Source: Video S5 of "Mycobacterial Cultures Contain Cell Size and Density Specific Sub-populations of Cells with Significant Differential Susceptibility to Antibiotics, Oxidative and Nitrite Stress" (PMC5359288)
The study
The authors sort Mycobacterium cells from mid-log cultures by Percoll density gradient, measure cell length, and test survival under antibiotic, oxidative and nitrite stress. They also film single cells and their daughters before, during and after a stress.

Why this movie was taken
It follows individual M. smegmatis mc2 155 cells through a temporary dose of 0.8 mM H2O2 (oxidative stress). Cells lie on a Middlebrook 7H9 agarose pad at 37°C and are imaged by DIC, with no fluorescent reporter; the methods state one image every 10 min. The legend gives H2O2 from t = 1:09 to 2:10 (red square), then replacement with 7H9 medium and about 6 h more. The green square labelled "7H9 media" marks plain medium. Coloured dots were added by the authors to track cells; at t = 0 the left cell is blue and the right cell pink. Daughters get new colours, and colours may be reused. Single panel; clock in h:min, 00:00 to 08:00; scale bar 5 µm.

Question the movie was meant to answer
How do the cells and their daughters grow and divide around the H2O2 exposure, and do sister cells behave alike or differently?

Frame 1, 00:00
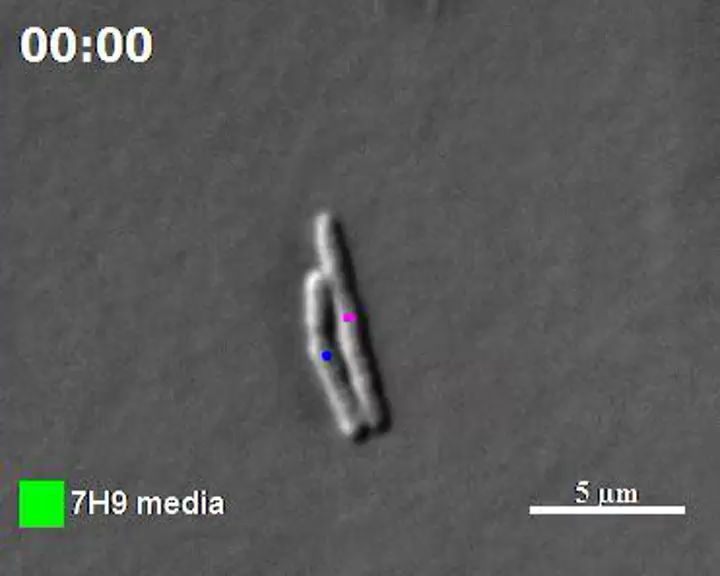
Two *Mycobacterium smegmatis* rods lie intact in plain 7H9 before any peroxide arrives; a single frame cannot yet show whether they are growing. They lie side by side with one pair of poles nearly level, and they already differ in size: the pink-marked cell is about 7 µm long and the blue-marked one about 5.5 µm. They may be sisters that slid alongside each other after division, but the frame cannot show their ancestry.

In other work, mycobacteria insert new peptidoglycan, arabinogalactan and mycolic acids near the poles, where Wag31 (DivIVA) organises the machinery; the old pole grows faster for most of the cycle while a newborn pole lags (PMC6978421). FtsZ places a septum, usually close to mid-cell, and unequal growth of the two poles afterwards makes the daughters unequal (PMC3438161). The daughters then snap apart, often in a V. Sisters can therefore inherit different lengths and growth poles, and a generation takes roughly 3 h.

H2O2 will enter these cells and, through Fenton chemistry with iron, can damage DNA, proteins and iron–sulfur clusters; KatG catalase, peroxiredoxins and mycothiol oppose it. The experiment asks whether growth and division pause, and whether relatives recover alike.

For now both outlines are smooth and in strong DIC relief, consistent with intact cells. Each rod bends slightly along its length, but neither shows a clear septum, so the longer cell is probably later in its cycle, though length alone cannot prove it.

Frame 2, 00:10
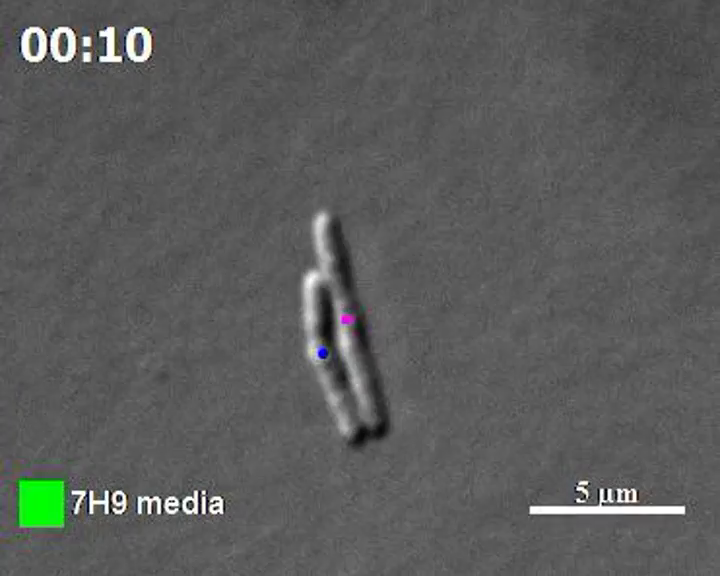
Both cells stay intact in plain 7H9, but neither measurably elongates or divides in these ten minutes. The blue- and pink-marked rods keep their lengths to within what the DIC image can resolve, and their poles keep the same offset.

A rod doubling in about 3 h should add roughly 4% in ten minutes, or 0.2–0.3 µm for these cells. That is close to the limit of reading a pole edge here, so slow polar growth could be hidden. The cells could also be adjusting to the agarose pad, but that is a guess.

Neither cell has a clear septum or the abrupt V-shaped bend of separating daughters. The bend in the blue-marked cell was already there at the start, so it is not evidence of a new division. A pre-stress growth rate will need the remaining frames before peroxide.

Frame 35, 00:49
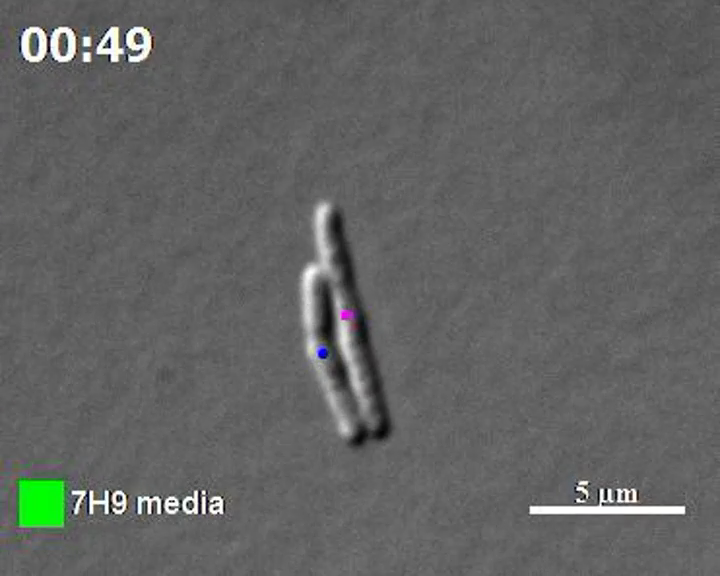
Both rods are now elongating slowly in plain 7H9, and the new length appears mainly at one pole of each cell. The two staggered poles advance by roughly 0.3 µm over 39 minutes, while the level poles at the other end stay essentially in place, so whole-image drift does not explain it. This fits polar wall insertion with one dominant growth pole per cell. The advancing poles may be the old, faster-growing ones, but their ancestry is unknown.

The blue- and pink-marked cells add similar amounts, so their length difference persists. Each gains only about 4–6%, against roughly 16% expected for a 3 h doubling. The cells may still be adapting to the pad, though reading pole edges in DIC leaves considerable uncertainty.

Neither rod shows a clear septum or V-shaped separation. With peroxide still about 20 minutes away, this modest growth is the pre-stress baseline, so slow growth later cannot automatically be blamed on H2O2.

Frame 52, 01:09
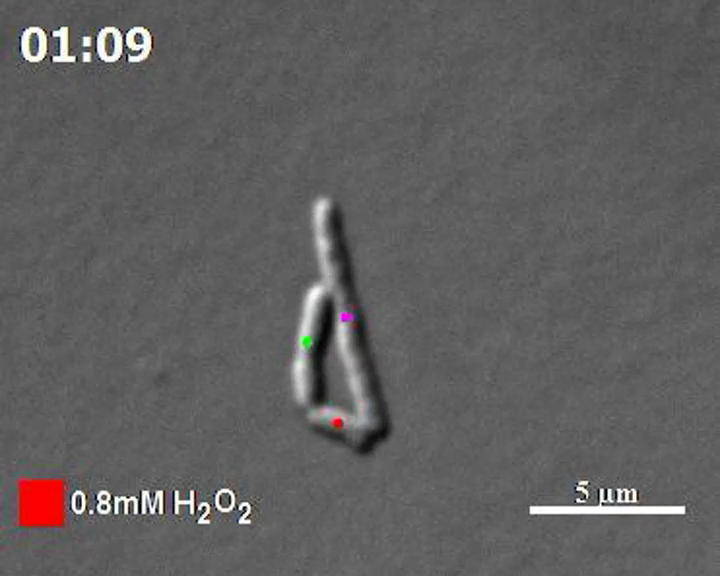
The shorter, blue-marked cell has divided before any peroxide arrived. Between 00:49 and 00:59, still in plain 7H9, its halves swung abruptly into a sharp V, and they held nearly the same pose to 01:09. In other work, *M. smegmatis* daughters part within about 20 ms when the weakened peripheral wall breaks mechanically (PMC4999543), so a septum was probably already present at 00:49 but unresolved by DIC.

Division is unequal: the green-marked daughter is about 4 µm long, the red-marked one about 2.2 µm, though its far end abuts the neighbour's pole and is hard to read. The longer daughter inherits the pole that had been advancing, and the mother's old bend appears to persist within it, away from the break.

The longer, pink-marked cell remains undivided and is still lengthening at its pre-stress pace, so my guess that it was later in its cycle looks wrong. H2O2 has only just been applied, and these sisters meet it newly separated and already different in size.

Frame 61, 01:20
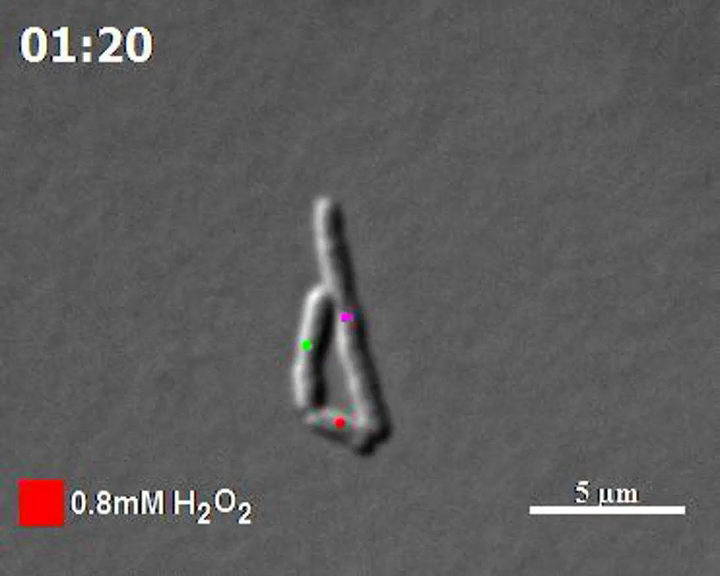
All three cells survive the first eleven minutes of peroxide structurally intact, with no visible lysis, shrinkage or bulging. The undivided pink-marked cell and the green- and red-marked sisters keep their lengths and the V-shaped arrangement to within what DIC resolves. The sisters' new poles may shift by about 0.1 µm, too little to call growth or movement.

This does not show that growth has stopped. At the slow pre-stress rate, the pink-marked cell would add only about 0.1 µm in this time, so continued growth and abrupt arrest would look alike.

H2O2 is small and uncharged and probably reached the cytoplasm within minutes. Any oxidised iron–sulfur clusters or DNA lesions, and their removal or repair, would be invisible in this unlabelled movie. In other work, oxidation of the repressor FurA raises *katG* expression, but whether that is happening here is a guess. So far, the size difference between sisters has produced no visible difference in response.

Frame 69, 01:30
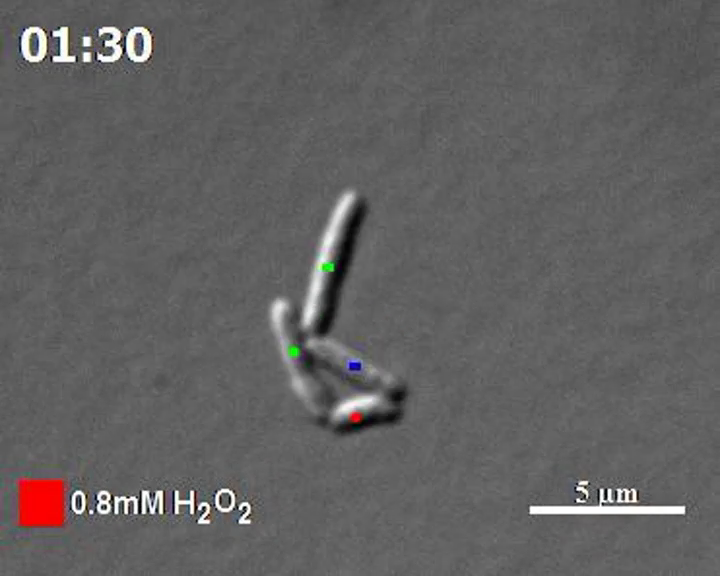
The longer, pink-marked cell has now divided about 20 minutes into peroxide, roughly half an hour after its neighbour. Its halves snapped into a kink of roughly 85° between 01:20 and 01:30, so oxidative stress at this dose did not block daughter separation. Septation was probably complete or well advanced before H2O2 arrived, and the final wall break is largely mechanical, so this says little about whether new septa can form.

Division is again unequal: the new green-marked daughter is about 4.8 µm, its blue-marked sister about 3.5 µm, and the longer one again keeps the pole that advanced earlier. Their summed length nearly matches the mother's, so growth during peroxide remains unresolved.

The older green- and red-marked sisters have rotated, probably pushed by the snap. The older green-marked cell looks fainter and the red-marked one stronger because DIC relief depends on orientation; neither shows clear evidence of lysis.

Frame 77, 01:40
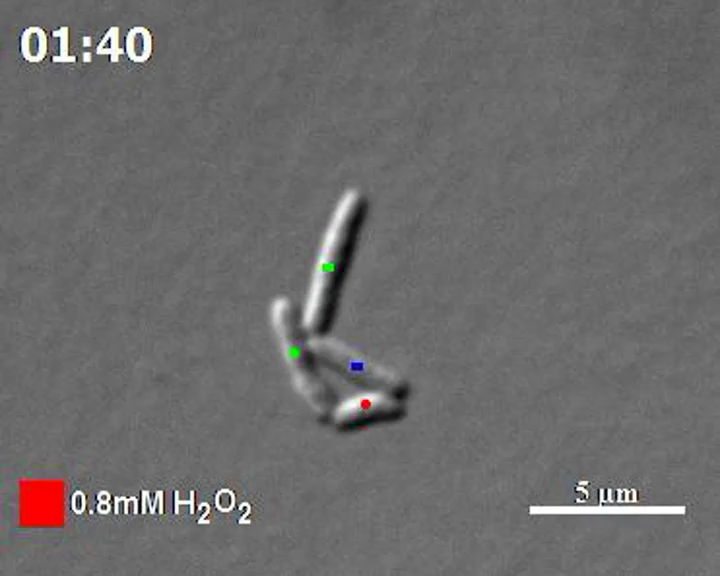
All four cells remain intact about half an hour into peroxide, and none visibly lyses, divides or clearly elongates in this interval. The newer green- and blue-marked sisters hold the angle reached at 01:30, which fits a wall break that releases its tension quickly and then leaves the daughters resting against the pad and their neighbours. The red-marked cell and the far pole of the blue-marked one shift by only about 0.1 µm, too little to separate growth from settling.

The free pole of the longer, newer green-marked daughter, inherited from the mother's advancing end, also stays put. At the pre-stress rate it would have moved less than 0.1 µm, so arrest is still unproven. Catalase and peroxiredoxins may be keeping damage sublethal, but intact outlines alone cannot show viability, since a cell can die without lysing. Neither sister pair yet shows a clear difference in its response to the stress.

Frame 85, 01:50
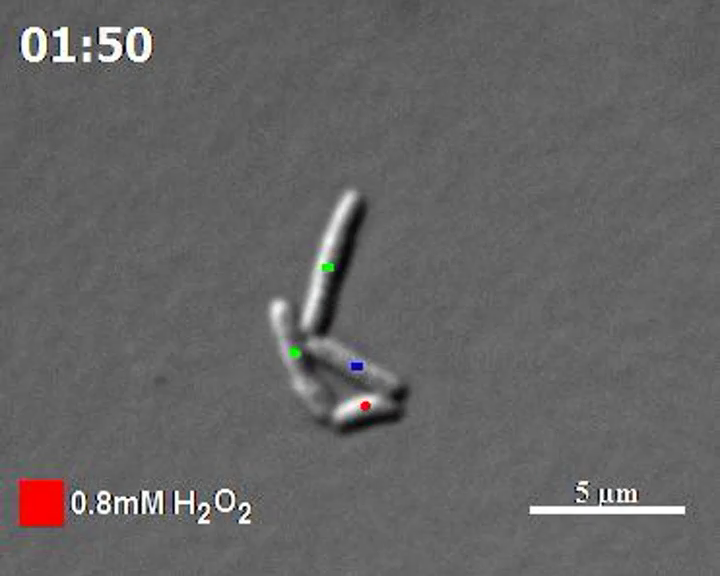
The four cells remain intact after about 40 minutes of peroxide, with no visible elongation, new division or lysis in this interval. The longer, newer green-marked daughter has not pushed out its free pole, and its blue-marked sister keeps its length and angle. The older green- and red-marked sisters move by no more than about 0.1 µm, more likely settling against the pad than growth.

The lack of extension is becoming more suggestive. At the pre-stress rate, that free pole should have gained roughly 0.3 µm since peroxide arrived, close to what was measurable earlier. Growth has therefore probably slowed, though the division's recoil complicates comparison across the whole exposure. If so, cells may be diverting NADPH and other resources to detoxification and repair, or oxidative damage may be limiting wall synthesis; DIC cannot distinguish these. Newborn cells may also grow slowly before their new poles activate, so peroxide need not be the only cause.

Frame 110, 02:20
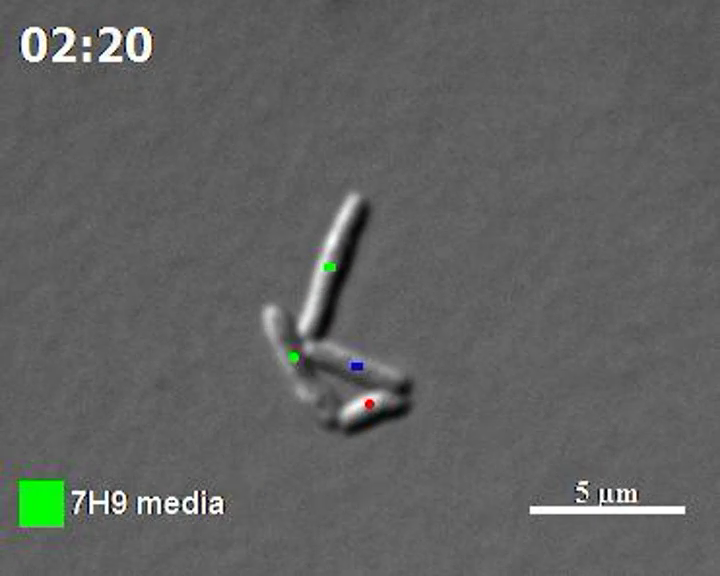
The four cells come through the end of peroxide exposure with little or no growth and no clear lysis, and by 02:20 they are back in plain 7H9. The newer, longer green-marked daughter still measures about 4.8 µm. At the pre-stress rate its free pole should have gained roughly 0.4 µm since 01:30, so growth has probably slowed or paused. Newborn lag remains a possible contributor.

The older sisters are shifting rather than clearly elongating. The green-marked one's free pole drifts outward by about 0.3 µm, starting before the medium change, while the red-marked one tilts and slides slightly after it. The green-marked cell also looks more sharply notched at its old bend. That could be an emerging division site, a local wall defect or a change in tilt; DIC does not yet decide.

Removing H2O2 stops the external supply, and surviving catalase could clear what remains inside quickly, but DNA and iron–sulfur repair would probably take longer. Ten minutes in 7H9 is too short to judge recovery.

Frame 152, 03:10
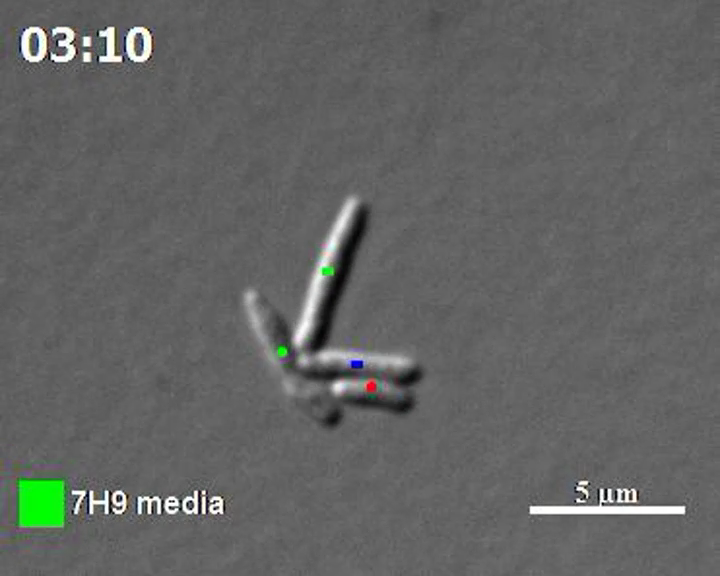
The older green-marked cell now appears to be elongating in fresh 7H9, the clearest sign of recovery so far. Its free pole moves outward from about 02:40 while its other end stays nearly in place, taking the cell from about 4.3 to 5 µm. Part of the outward drift I called shifting at 02:20 may therefore have been early growth, although a change in tilt could exaggerate the gain.

Growth is probably returning in the others too. The newer green-marked and blue-marked cells each add about 0.2–0.3 µm over these 50 minutes, roughly twice what the green-marked one gained during peroxide. The red-marked sister gains only about 0.15 µm by 03:00, but it is so short that this is some 8%, a fraction close to its longer sister's. Unequal recovery within this pair is therefore not yet shown.

The blue-marked cell pivots gradually, then between 03:00 and 03:10 the red-marked cell swings away from its sister's pole to lie alongside it. Growth pressure or release of a residual wall link could drive this; it is not a new division. The older green-marked cell's bend deepens and its inner half looks lumpy, probably because that half lies in the direction DIC shows weakly, although a future division site or wall damage is possible.

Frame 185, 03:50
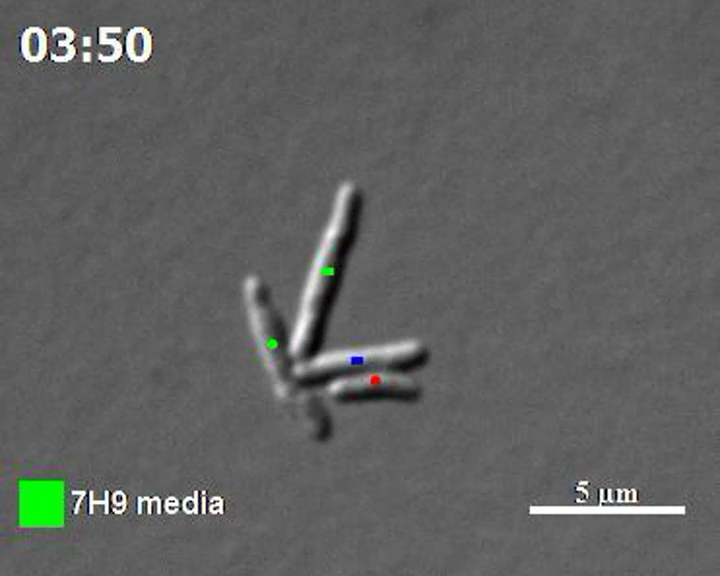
The cells are now growing again about 1 h 40 min after peroxide removal, and recovery is no longer confined to the older green-marked cell. The newer green-marked daughter lengthens from about 5.0 to 5.6 µm and its blue-marked sister from about 3.8 to 4.2 µm, roughly 10–12% each in 40 minutes and faster than the pre-stress baseline. Wall synthesis has therefore resumed in both. The red-marked cell gains nearly 0.4 µm, about 16%, the same fraction as its longer sister, so this pair is regrowing in proportion to size.

The older green-marked cell remains one bent rod. Its outer part holds nearly still while its inner part swings away from the neighbours and the bend between them sharpens, which favours a developing constriction over simple wall damage. No daughters have separated and no new markers appear. The blue-marked cell pivots further at the same time, probably pushed.

The newer green-marked cell develops a narrower outer end, now about 1 µm long and stretching back from its free pole, roughly double its extent at 03:10. This is probably wall made since the medium change at a regrown, slimmer pole rather than a future septum.

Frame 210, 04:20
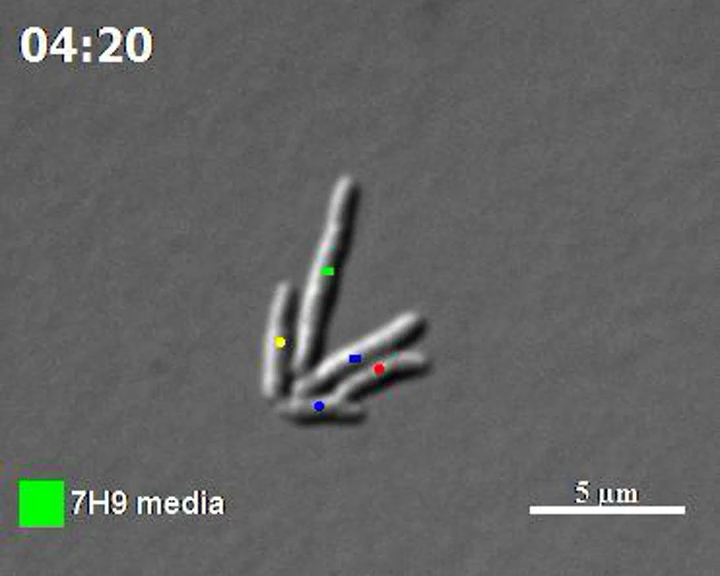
The older green-marked cell completes its division between 04:10 and 04:20, the first completed after peroxide removal. Its halves snap from nearly in line to roughly a right angle, and new markers now label a yellow daughter of about 3.6 µm and a blue-circle daughter of about 2.8 µm. The break falls at the bend that had been sharpening, and until then the two halves kept their alignment, as expected if a completed septum holds until its outer wall fails. The inner half's clean outline afterwards argues against wall damage.

The mother was born around 00:59, so her cycle lasted about 3 h 20 min including the stress, little longer than a typical generation. Her shorter, red-marked sister is longer now but undivided, a clear difference in timing that her smaller birth size could explain without unequal damage.

The snap probably pushed the red- and blue-square-marked cells aside. The newer green-marked cell adds about 0.5 µm and its narrower outer end keeps lengthening, with no separation yet.

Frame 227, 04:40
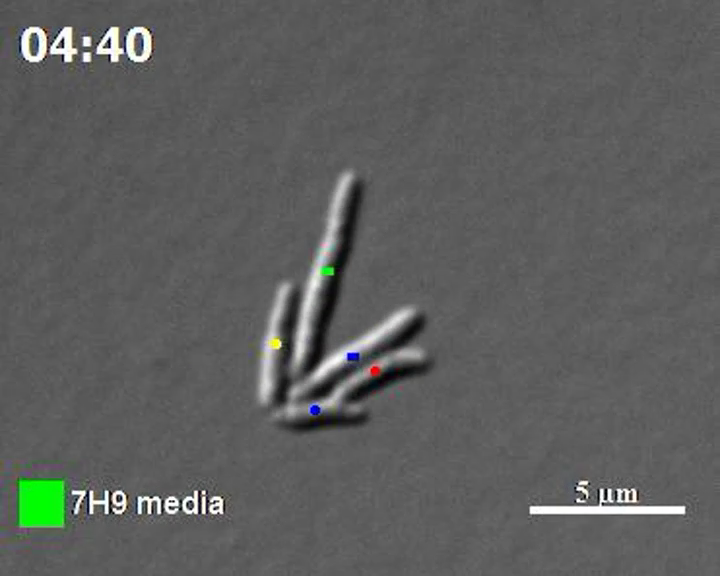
All five cells keep lengthening in plain 7H9, and none divides in these 20 minutes, so recovery is now sustained growth rather than the release of divisions prepared earlier. The green-square cell gains about 0.2 µm, reaching about 6.5 µm. The yellow, blue-circle and blue-square cells add roughly 0.2–0.3 µm each, and the red-marked cell about 0.1–0.2 µm, close to the reading limit.

The newborn yellow and blue-circle sisters show no obvious post-division pause, gaining about 8–9% against 3–4% for the green-square cell, and their apparent gains lie mostly at the poles made by their recent separation. In other work newborn poles first grow at only about 0.15 µm per hour (PMC6978421), so pushing by neighbours, sliding or overlap hiding those ends is at least as likely as early new-pole growth.

The green- and blue-square sisters are now about 3 h 10 min old, stress included, and both remain undivided. The longer one's narrower outer part now reaches roughly 2 µm back from the free pole, fitting continued growth at that pole; no abrupt bend marks daughter separation.

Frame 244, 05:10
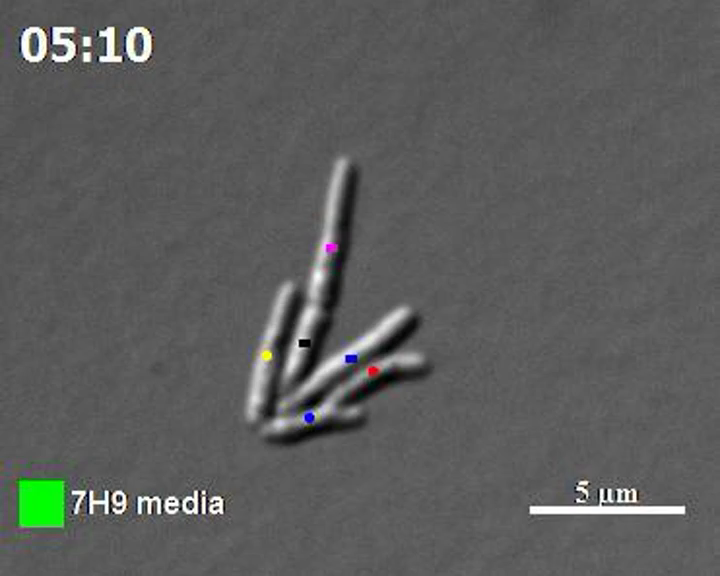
The newer green-square cell divides between 04:50 and 05:10, completing a cycle of about 3 h 30 min that began during peroxide. A sharp notch now separates a pink-square daughter of about 4.8 µm from a black-square daughter of about 2.5 µm. As in the earlier divisions, the longer daughter keeps the pole that had been advancing. The break lies far from the boundary of the narrower outer part, which supports reading that part as regrown pole and not a septum. The halves stay almost in line rather than snapping into a V. The flanking yellow- and blue-square-marked cells may restrain them, but in other work *M. smegmatis* also separates fast in a straight mode without a V (PMC4999543).

The yellow cell adds roughly 0.6–0.7 µm and its blue-circle sister about 0.4 µm, both again displaced outward at their newly formed poles. Pushing alone cannot lengthen them, so both are growing, though old-pole growth with sliding remains possible. The red- and blue-square-marked cells gain little and stay undivided, so both sister pairs first exposed to peroxide now show the longer sister dividing first.

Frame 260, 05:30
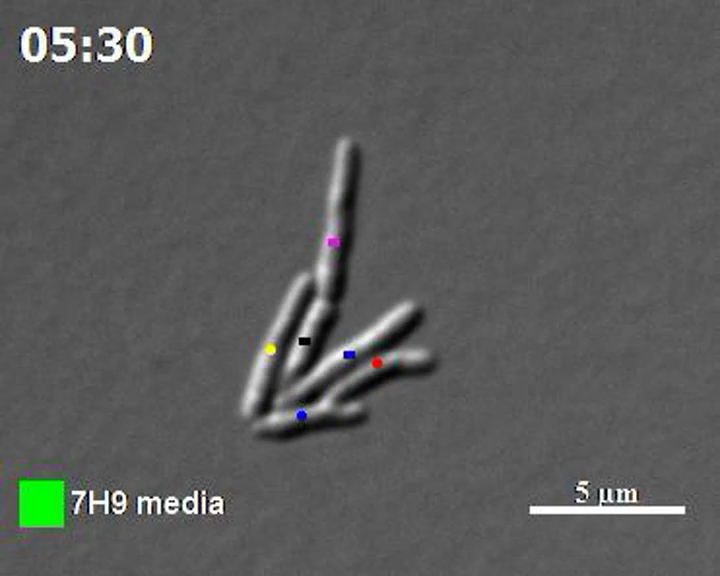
The six cells continue to grow in plain 7H9, with no new division, and extension is clearest at inherited poles. The pink-square daughter gains about 0.3 µm soon after birth. Its free pole advances about 0.5 µm relative to the pad, a little more than it grows, so the whole cell also shifts slightly outward, perhaps because the confined black-square sister is growing or sliding. Their junction opens slightly, still without a strong V. The pink-square cell's slender outer half persists, supporting a narrower regrown pole over an imminent septum.

The yellow cell gains roughly 0.4 µm, now mostly at its old pole, as it pivots toward the pink-square cell. This strengthens old-pole growth with sliding as an explanation for its earlier new-pole displacement. The blue-circle cell gains about 0.3 µm and still moves outward at its new end.

The red- and blue-square-marked cells gain only 0.1–0.2 µm and remain undivided at about 4.5 and 4 h old. Each now clearly trails its longer sister's cycle, though smaller birth size could explain this without unequal oxidative damage.

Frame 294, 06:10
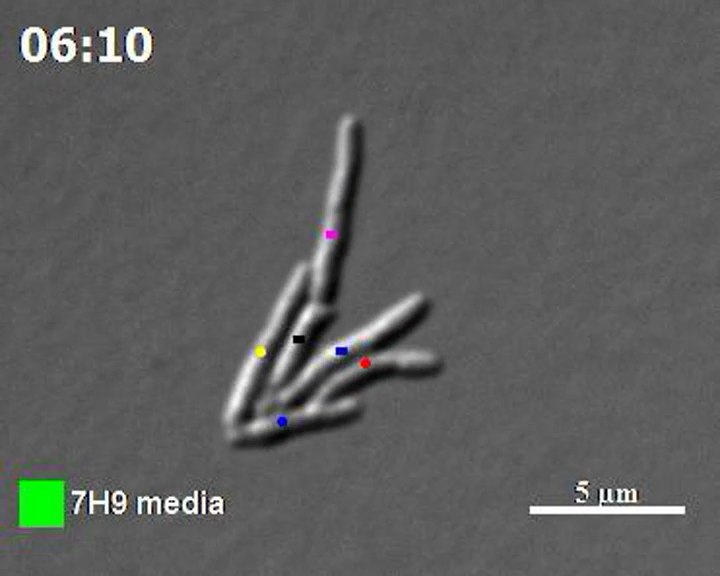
All six cells keep growing in plain 7H9 without dividing, and the slow siblings now clearly join in. The blue-square cell gains about 0.4–0.5 µm, and the red-marked cell probably a similar amount, though its inner end is partly hidden. Their long cycles, now about 4 h 40 min and over 5 h, therefore reflect delayed division with growth continuing, not permanent arrest. The red-marked cell's outer bend looks more notched, a possible division site, but nothing has separated.

The pink-square cell adds about 0.7 µm, almost all at its inherited free pole, while its inner end stays nearly still. Its outline is now smoother, again favouring a regrown pole over a septum. Its black-square sister gains perhaps 0.4 µm, and their ends become more offset as they slip past each other.

The yellow and blue-circle sisters each gain about 0.8 µm and again extend outward mainly at their newly formed ends. The blue-circle cell's opposite end retreats by only about 0.1 µm, near the reading limit. That end could be growing while the cell slides inward, or the new end could be growing itself; without a mark on the wall the two look alike.

